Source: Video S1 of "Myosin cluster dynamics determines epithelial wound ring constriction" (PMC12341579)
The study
The authors make controlled round wounds in monolayers of MDCK (dog kidney epithelial) cells and film the edge of the hole, to study how myosin is organised there and how this relates to wound behaviour. Cells are grown around PDMS micropillars 50 µm in diameter; removing the pillars leaves circular holes.

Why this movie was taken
It is part of the basic description of the wounds. The distance between neighbouring holes was varied to change the number of cells lying between them. Left: phase contrast. Right: the same fields in fluorescence, MRLC-GFP (myosin regulatory light chain, white), which reports myosin. The three rows are spacings of 30, 100 and 200 µm; from the scale bars these appear to run top to bottom. No drug is stated. Widefield imaging; printed clock in hh:mm:ss, 00:00:00 to 04:30:00, about 5 min per frame if evenly spaced. Scale bars 50 µm.

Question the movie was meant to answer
How do the holes change over time, does this differ with the spacing between them, and how does the myosin signal at their edges behave?

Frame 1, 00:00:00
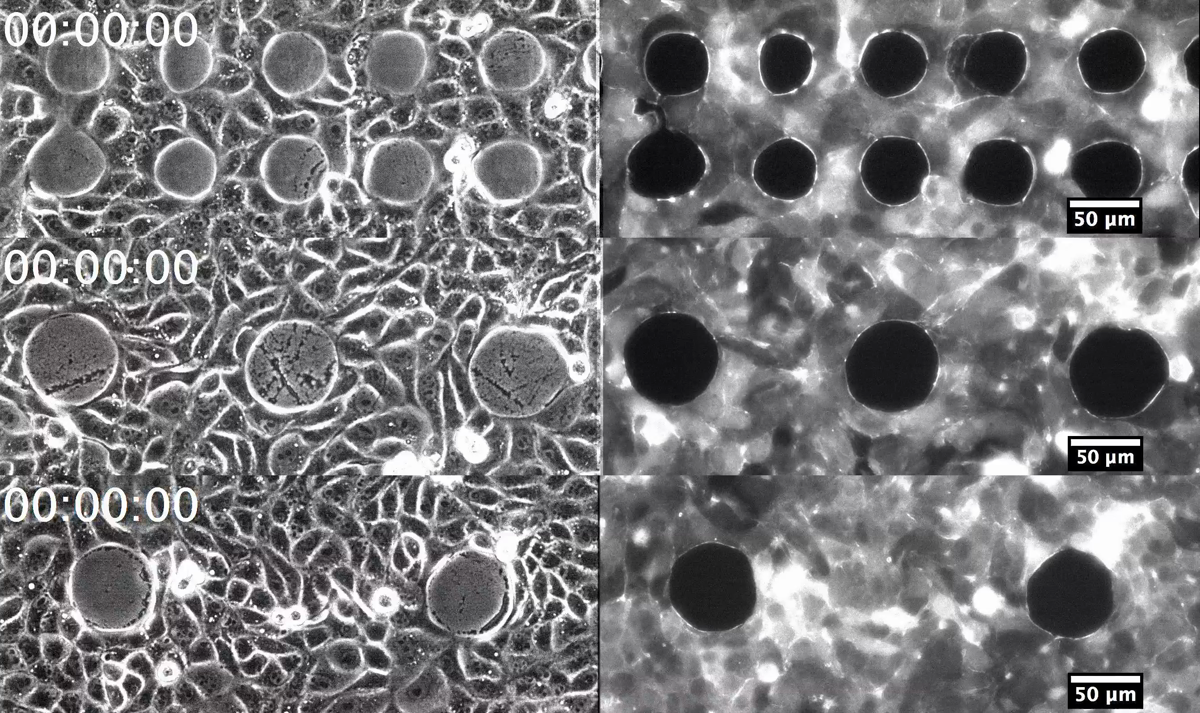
An MDCK monolayer is a sheet of epithelial cells joined by cadherin junctions, which couple one cell's actomyosin to the next, so the sheet can carry tension. At a free edge, known closure mechanisms are a contractile actomyosin cable, which can work as a purse string, and crawling by lamellipodia (PMC4510701). Because these cells grew around pillars, the holes open with little cell damage, so the edge responds mainly to lost contact and to tension in the sheet. Changing the spacing asks whether the amount of tissue between holes, from one or two cells at 30 µm to many at 200 µm, alters edge movement and myosin organisation.

At clock zero the edge cells already form smooth, mostly round margins. The exceptions are at 30 µm: a thin, MRLC-GFP-poor flap lies along the left of the fourth upper hole, perhaps a flat lamella, and a narrow neck runs between cells from the lower-left hole. MRLC-GFP outlines much of each margin as a thin, uneven line with brighter spots, clearest at 30 µm, so myosin is already enriched there. That suggests a tensed edge, though MRLC-GFP reports where myosin is, not force. Holes measure about 45 µm across at 30 µm spacing but 58–66 µm at the wider ones. Centre-to-centre distances there exceed the stated spacing by about 60 µm, so those cells probably grew around wider outlines rather than recoiling. Cell-to-cell brightness differs greatly, probably through uneven expression, so myosin is best compared within a cell.

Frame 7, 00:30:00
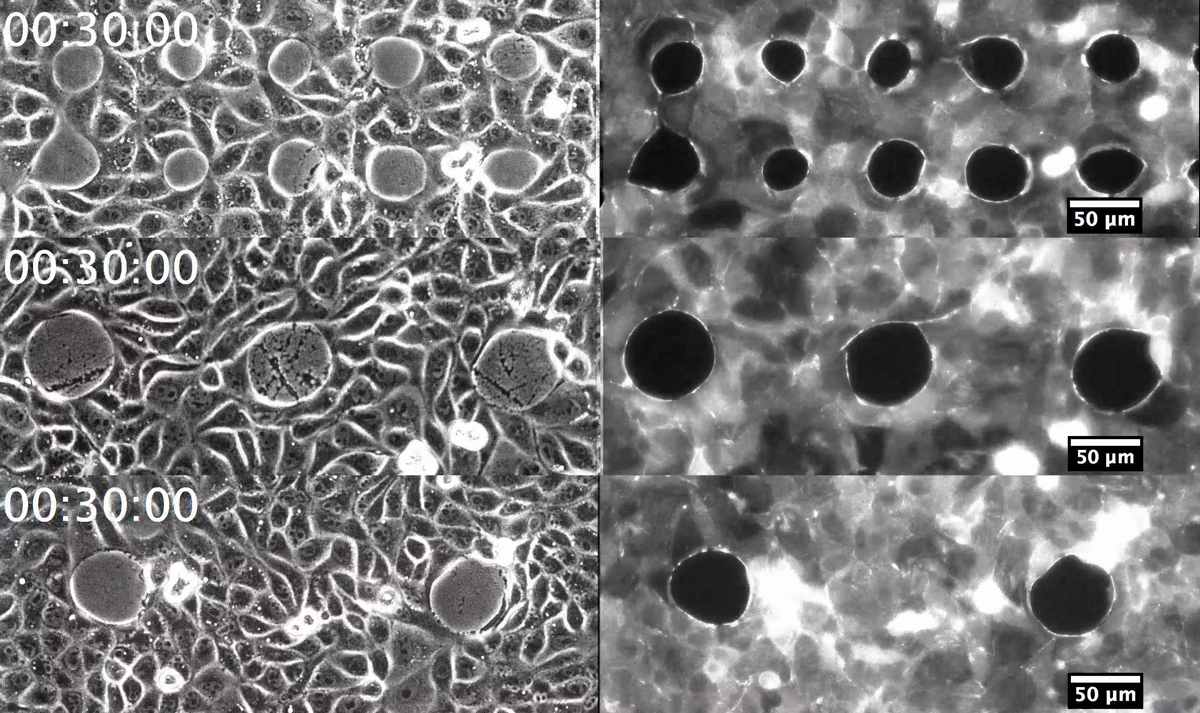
The edge cells are closing the holes and building up myosin along them. In the holes that could be compared at all three spacings, MRLC-GFP at the rim rises by roughly 20–75% relative to the tissue just behind it. Relative shrinkage is fastest where the tissue between holes is narrowest: at 30 µm some holes fall from about 40–45 to 30 µm across, roughly half their area, while the slowest lose about a tenth of their diameter. At 100 and 200 µm, diameters fall by about 2–8 µm. The 30 µm holes started smaller, so spacing is not the only possible cause, and the variation among neighbours points to local cell differences. At the lower-left 30 µm hole, cells meet across the narrow neck by about 00:15, leaving a hole with a pointed top and a pointed lower corner.

Most edges stay smooth, consistent with contraction along the edge, though the images alone cannot exclude crawling. Pull is probably unequal: the middle 100 µm hole gains a sharp corner, and its upper myosin line continues into the tissue, probably along cell borders, so edge tension may be carried outward there. At the 100 µm hole beside it, a rounded cell just behind the margin begins to flatten, and the narrow bright cell between it and the hole bulges into the gap, perhaps squeezed out by its spreading neighbour.

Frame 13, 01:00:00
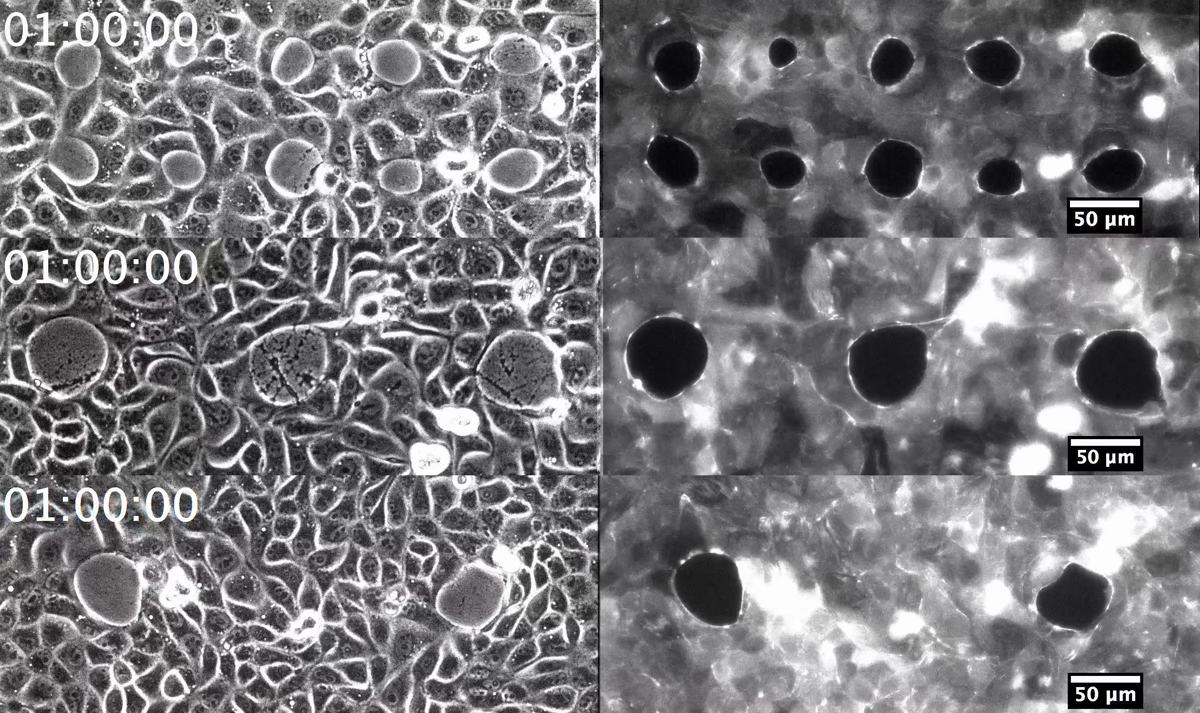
Closure continues, but each hole's ring of edge cells runs on its own schedule, even at 30 µm. There, the second upper hole falls from about 28 to 19 µm across and the fourth lower one from about 41 to 28 µm, while the third lower hole beside it hardly changes. The second lower hole, an early fast closer, now stalls, as do the first and third upper ones. Spacing alone cannot explain this; local differences in tension, adhesion or crowding probably matter. The wide spacings vary too: the right 200 µm hole loses about a third of its area, but the right 100 µm hole almost none.

The pointed lower-left hole rounds up, as expected if pull along its edge evens out, although advance of the cells at its tip would look similar. Elsewhere edges become angular, notably the right 200 µm hole, with MRLC-GFP still in separate bright segments and spots, suggesting uneven contraction or advance.

At the middle 100 µm hole, the myosin line persists and meets the margin at an upper corner, supporting an outward mechanical link. At the right 100 µm hole, the bulging bright cell breaks into lobes by about 00:45 as the cell behind it spreads to full size, and then largely disappears from the edge. That leaves a ragged margin, so the protrusion was probably a squeezed or dying cell rather than lasting advance.

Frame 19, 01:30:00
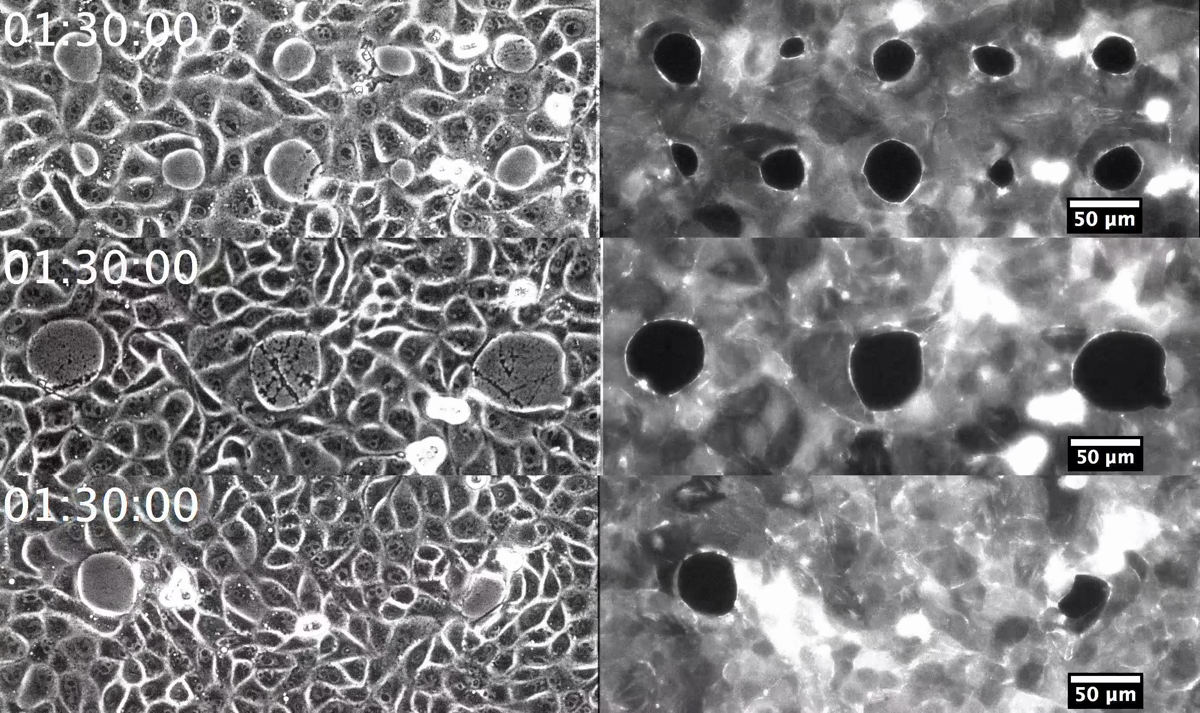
Edge cells now close some holes from one side rather than tightening them evenly. At the lower-left 30 µm hole, the left margin sweeps inward by about 17 µm while the right barely moves, taking it from about 35 to 19 µm across. The right 200 µm hole does much the same, from roughly 45 to 31 µm, so rapid closure is not confined to narrow spacing. Such asymmetry fits locally faster crawling, or myosin contraction against tissue that yields more on one side.

The third lower 30 µm hole stays about 41 µm wide despite a nearly continuous MRLC-GFP rim, and its stalled left neighbour also keeps a bright edge. Enriched edge myosin therefore does not predict closure; outward tissue pull probably balances it there.

The right 100 µm hole widens by about 10 µm, mostly as its ragged side retreats, probably because the edge lost a cell there and yields to pull from the tissue. The middle hole squares off while its outward myosin line becomes less distinct, leaving the earlier tension link less certain.

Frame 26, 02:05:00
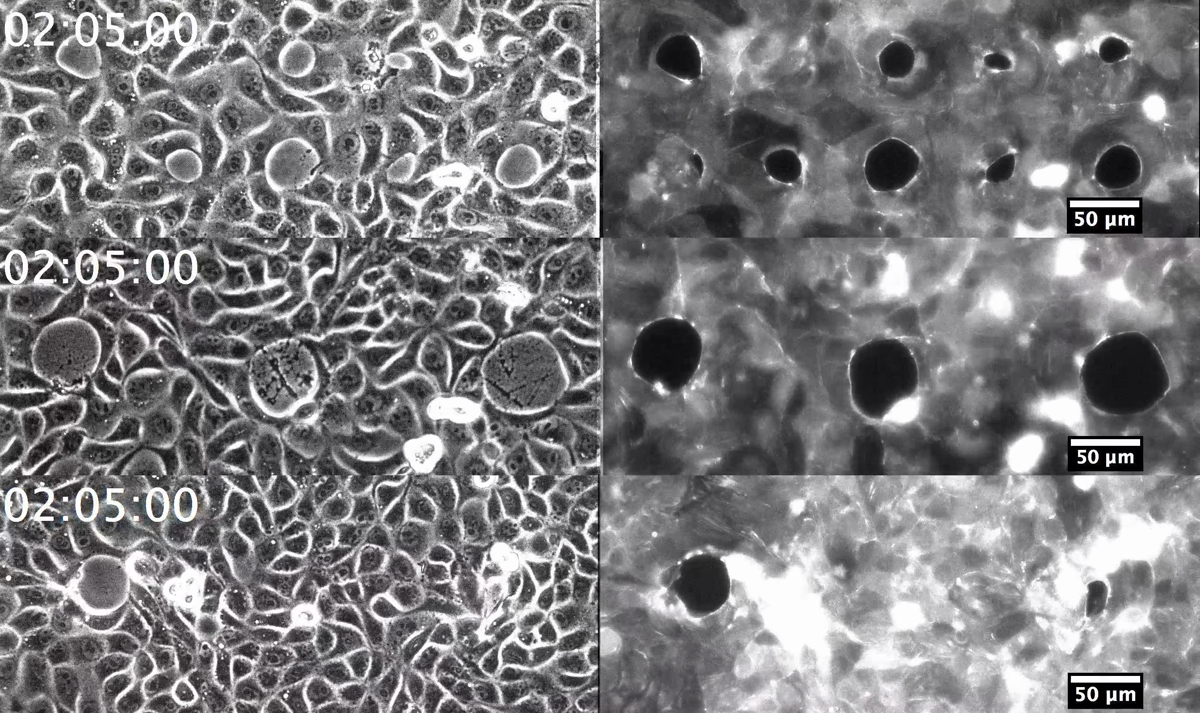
The edge cells now seal a hole completely: the second upper 30 µm hole disappears by about 01:55, and no distinct MRLC-GFP ring remains, as expected if edge myosin disperses once the cells meet. The lower-left hole shrinks to a narrow slit and the upper-right falls from about 28 to 18 µm across, while the upper-left loses only 3–4 µm. The right 200 µm hole also narrows sharply, from about 31 to 15 µm, so local conditions still outweigh spacing.

Open margins reshape as well as shrink. The right 100 µm hole loses its ragged pocket and becomes smooth, probably through local contraction or cell advance, so its earlier widening was temporary. The middle hole first extends downward by about 8 µm into a taper; the cell beside the tip then becomes compact, brightens strongly and bulges in. Its phase-bright halo suggests that it rounds up and thickens, which would raise widefield MRLC-GFP without recruitment to the edge, rather than crawling as a flat sheet. At the left 100 µm hole, a myosin line now runs outward from an upper corner, suggesting that edge tension can be transmitted along neighbouring cell borders.

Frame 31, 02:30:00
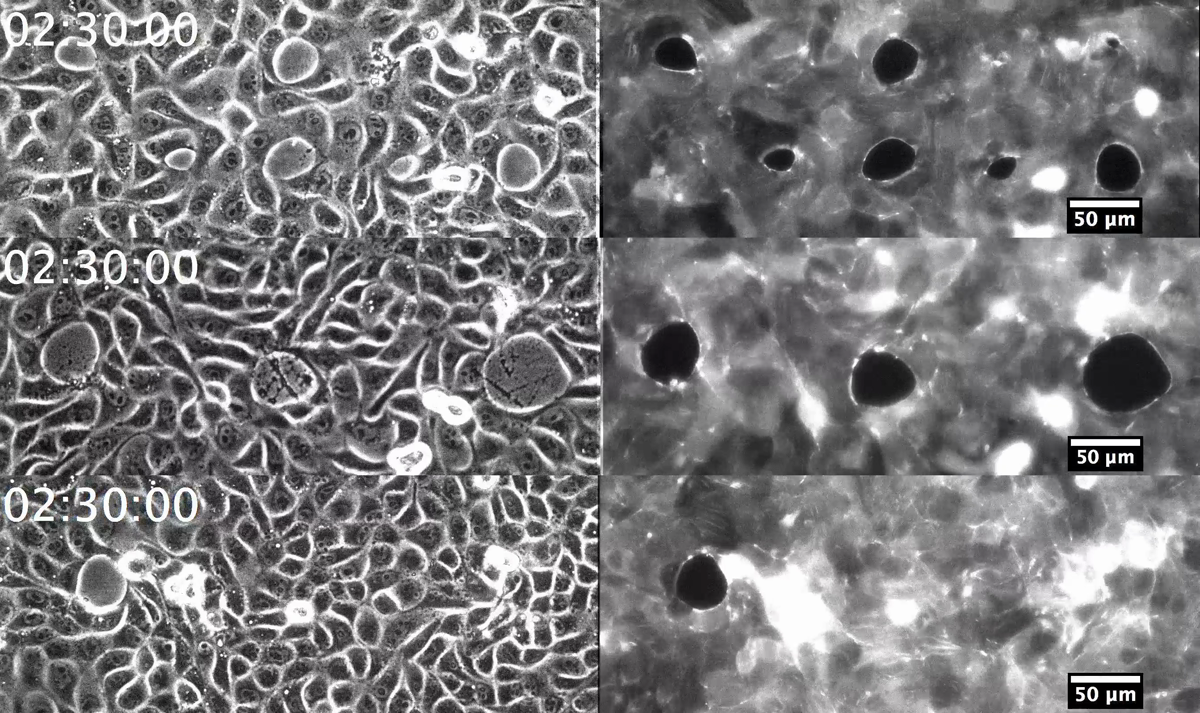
Edge cells seal several holes, and closure is no longer limited to narrow spacing. At 30 µm, the lower-left slit disappears by about 02:15 and the fourth upper hole by about 02:25, while the upper-right dwindles to a speck. The right 200 µm hole is gone by about 02:25 too. No distinct MRLC-GFP ring outlasts these closures, though very bright cells limit that reading at 200 µm. The long-stalled third lower 30 µm hole also starts to close: a cell advances from its lower right behind a bright myosin front, cutting its height from about 38 to 29 µm while the opposite edge stays put.

The third upper 30 µm hole instead reopens from about 25 to 31 µm across, as its right neighbour seals and the third lower hole begins to close. Its left and lower edges retreat most, by 5–6 µm, and there the rim holds little more myosin than the cells behind it, while the right edge stays myosin-rich and moves about 3 µm. That fits a weakened stretch of edge yielding to pull from the tissue, rather than pull from the right neighbour alone.

At the middle 100 µm hole, upper and lower edges both move in and the height falls from about 55 to 39 µm, with bright MRLC-GFP segments along the smoothed rim. The bulging cell elongates and dims; small separate bodies lie in its place after 02:15, so division or breakup is as likely as spreading.

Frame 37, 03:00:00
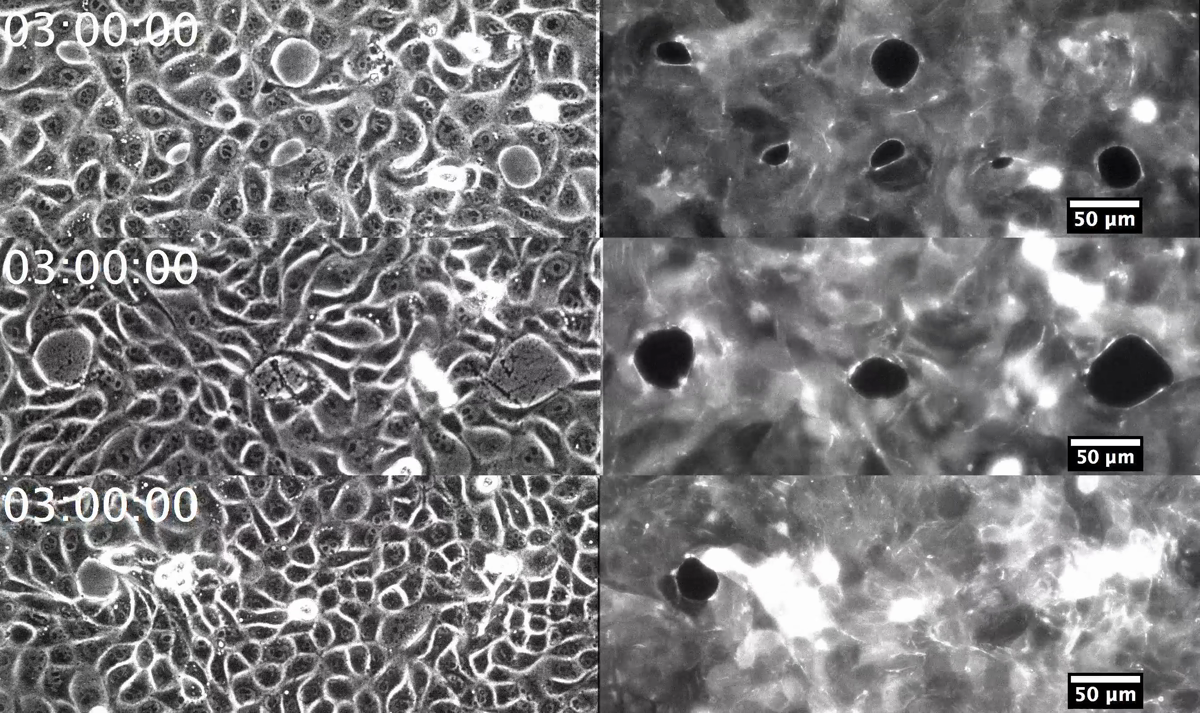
A cell from the lower right keeps pushing across the third lower 30 µm hole and is now closing it at about 0.3 µm per minute. The open area shrinks from roughly 32 to 19 µm across as an MRLC-GFP-poor crescent fills that side, while the far edge hardly moves. A bright, nearly straight MRLC-GFP line marks its front. Phase contrast shows a nucleus inside the crescent, so a whole thin or weakly expressing cell is moving in, probably by crawling, and the taut-looking myosin front suggests that contraction accompanies it. Similar dim patches on the left of the remaining 200 µm hole behave differently. They are separate cells behind a myosin line that stays in place, and the hole narrows by about 5 µm mainly because its right margin advances.

Elsewhere, the upper-right 30 µm speck seals, the upper-left hole flattens, and the middle 100 µm hole shrinks mainly in height, from about 38 to 28 µm. The left 100 µm hole and third upper 30 µm hole keep their size despite myosin-rich stretches of rim, while the right 100 µm margin draws into corners, probably under uneven pull. Crawling or its absence may therefore help explain why myosin enrichment alone has not predicted closure.

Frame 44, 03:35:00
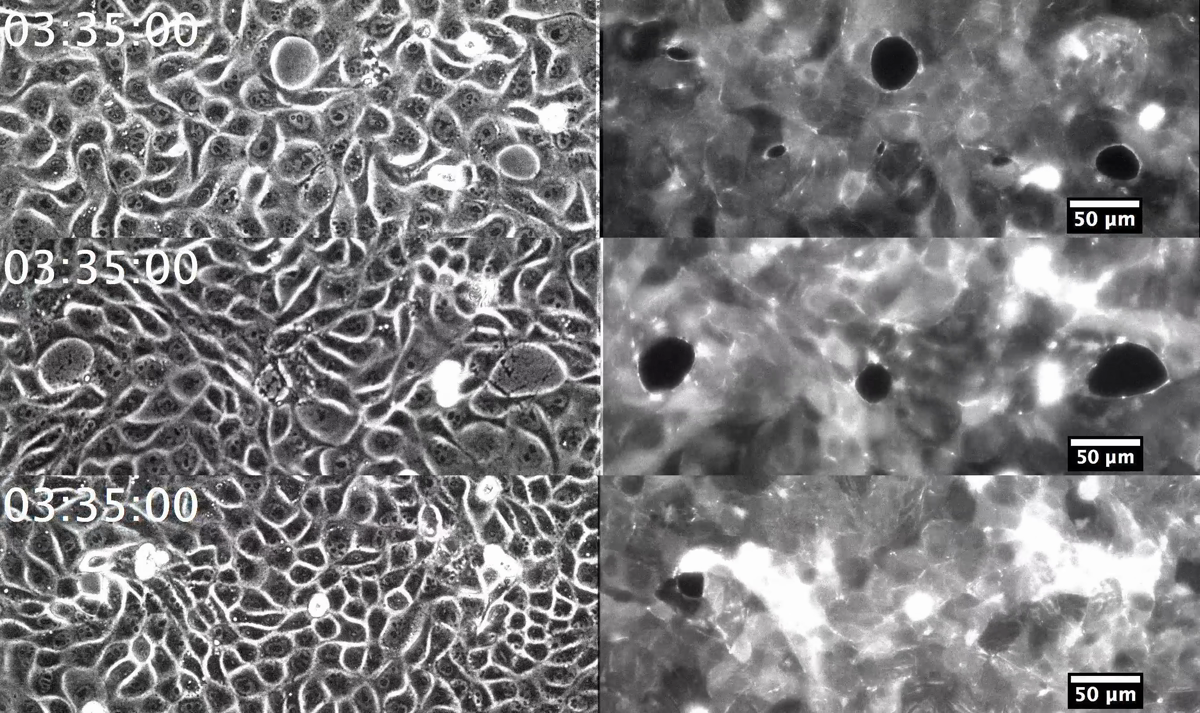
Edge cells are finishing off the third lower 30 µm hole, which drops from about 22 µm long to a tiny slit. The advancing cell keeps its dim MRLC-GFP signal and a distinct outline, and phase contrast shows its nucleus inside the former hole, so the cell body itself has moved in. The upper-left 30 µm hole flattens to a slit about 7 µm high.

At the middle 100 µm hole, the margin rounds before it shrinks much: it narrows while growing slightly taller, then falls to about 25 µm across, fastest after 03:20. Rounding with bright MRLC-GFP spots on the rim suggests contraction along the edge. Myosin lines converge just above it, so neighbouring borders probably bear load too. The right 100 µm hole flattens to roughly 37 µm high but stays wide. The remaining 200 µm hole becomes straight-sided and about 17 µm wide as a cell advances from its lower right and the upper margin descends; its left edge stays in place, so this closure is one-sided.

The third upper 30 µm hole instead lengthens by about 4 µm despite its thin myosin rim, so outward pull probably still competes with edge contraction.

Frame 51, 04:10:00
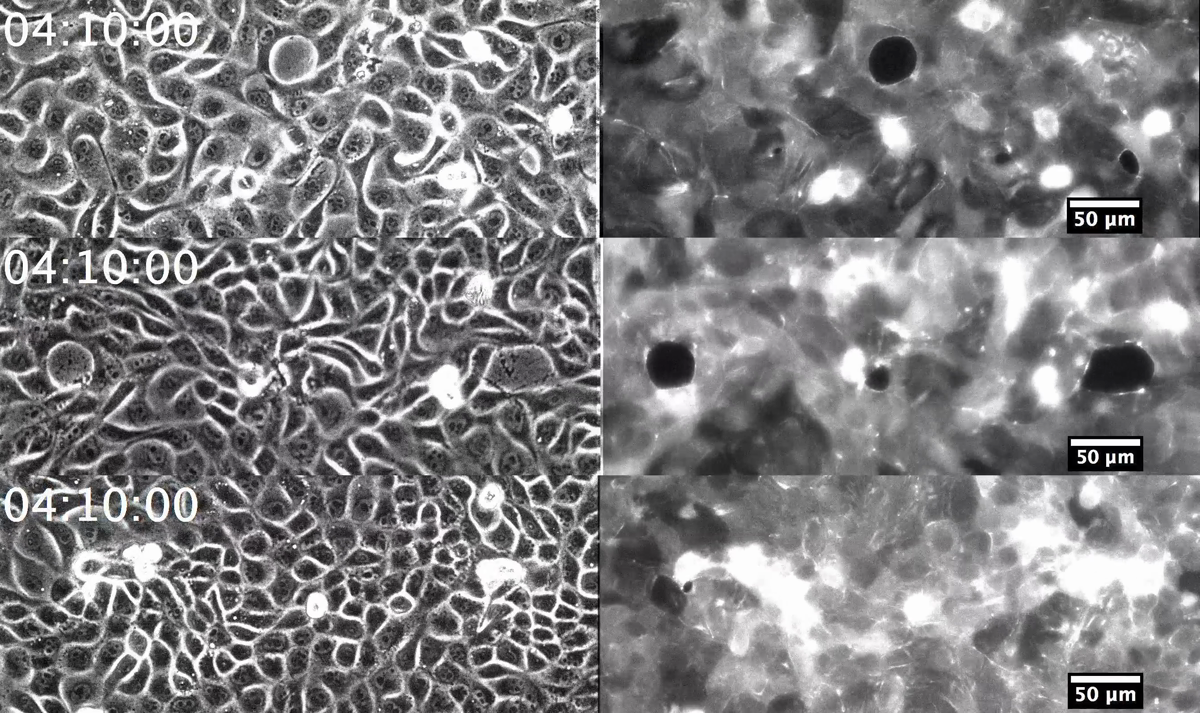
Edge cells nearly finish the closures already under way, and the holes left open become more compact. At 200 µm spacing, the last hole shrinks from about 17 µm to a speck of roughly 6 µm, mainly as its right and upper margins close onto a left edge that moves only about 4 µm; the dim cells on that left side stay behind the edge. The lower-right 30 µm hole also closes unevenly, its left margin moving in while the right holds (about 29 to 12 µm wide). The upper-left slit seals by about 03:50, and the other small 30 µm slits vanish or become specks.

The third upper 30 µm hole loses its recent elongation and rounds to about 34 µm, so that stretch was temporary, but it gains no lasting closure. The middle 100 µm hole falls steadily to about 16 µm while myosin lines still fan out above it, so tension carried into the tissue does not prevent closure. Its neighbours shrink too, the right one becoming angular.

Several 30 µm cells brighten. One rounds up by 03:45 and shows the bar of a metaphase plate in phase contrast, so the sheet is dividing while it closes. Greater thickness of such rounded cells would raise the widefield signal without myosin recruitment, and the cause of brightening in the others is unclear.

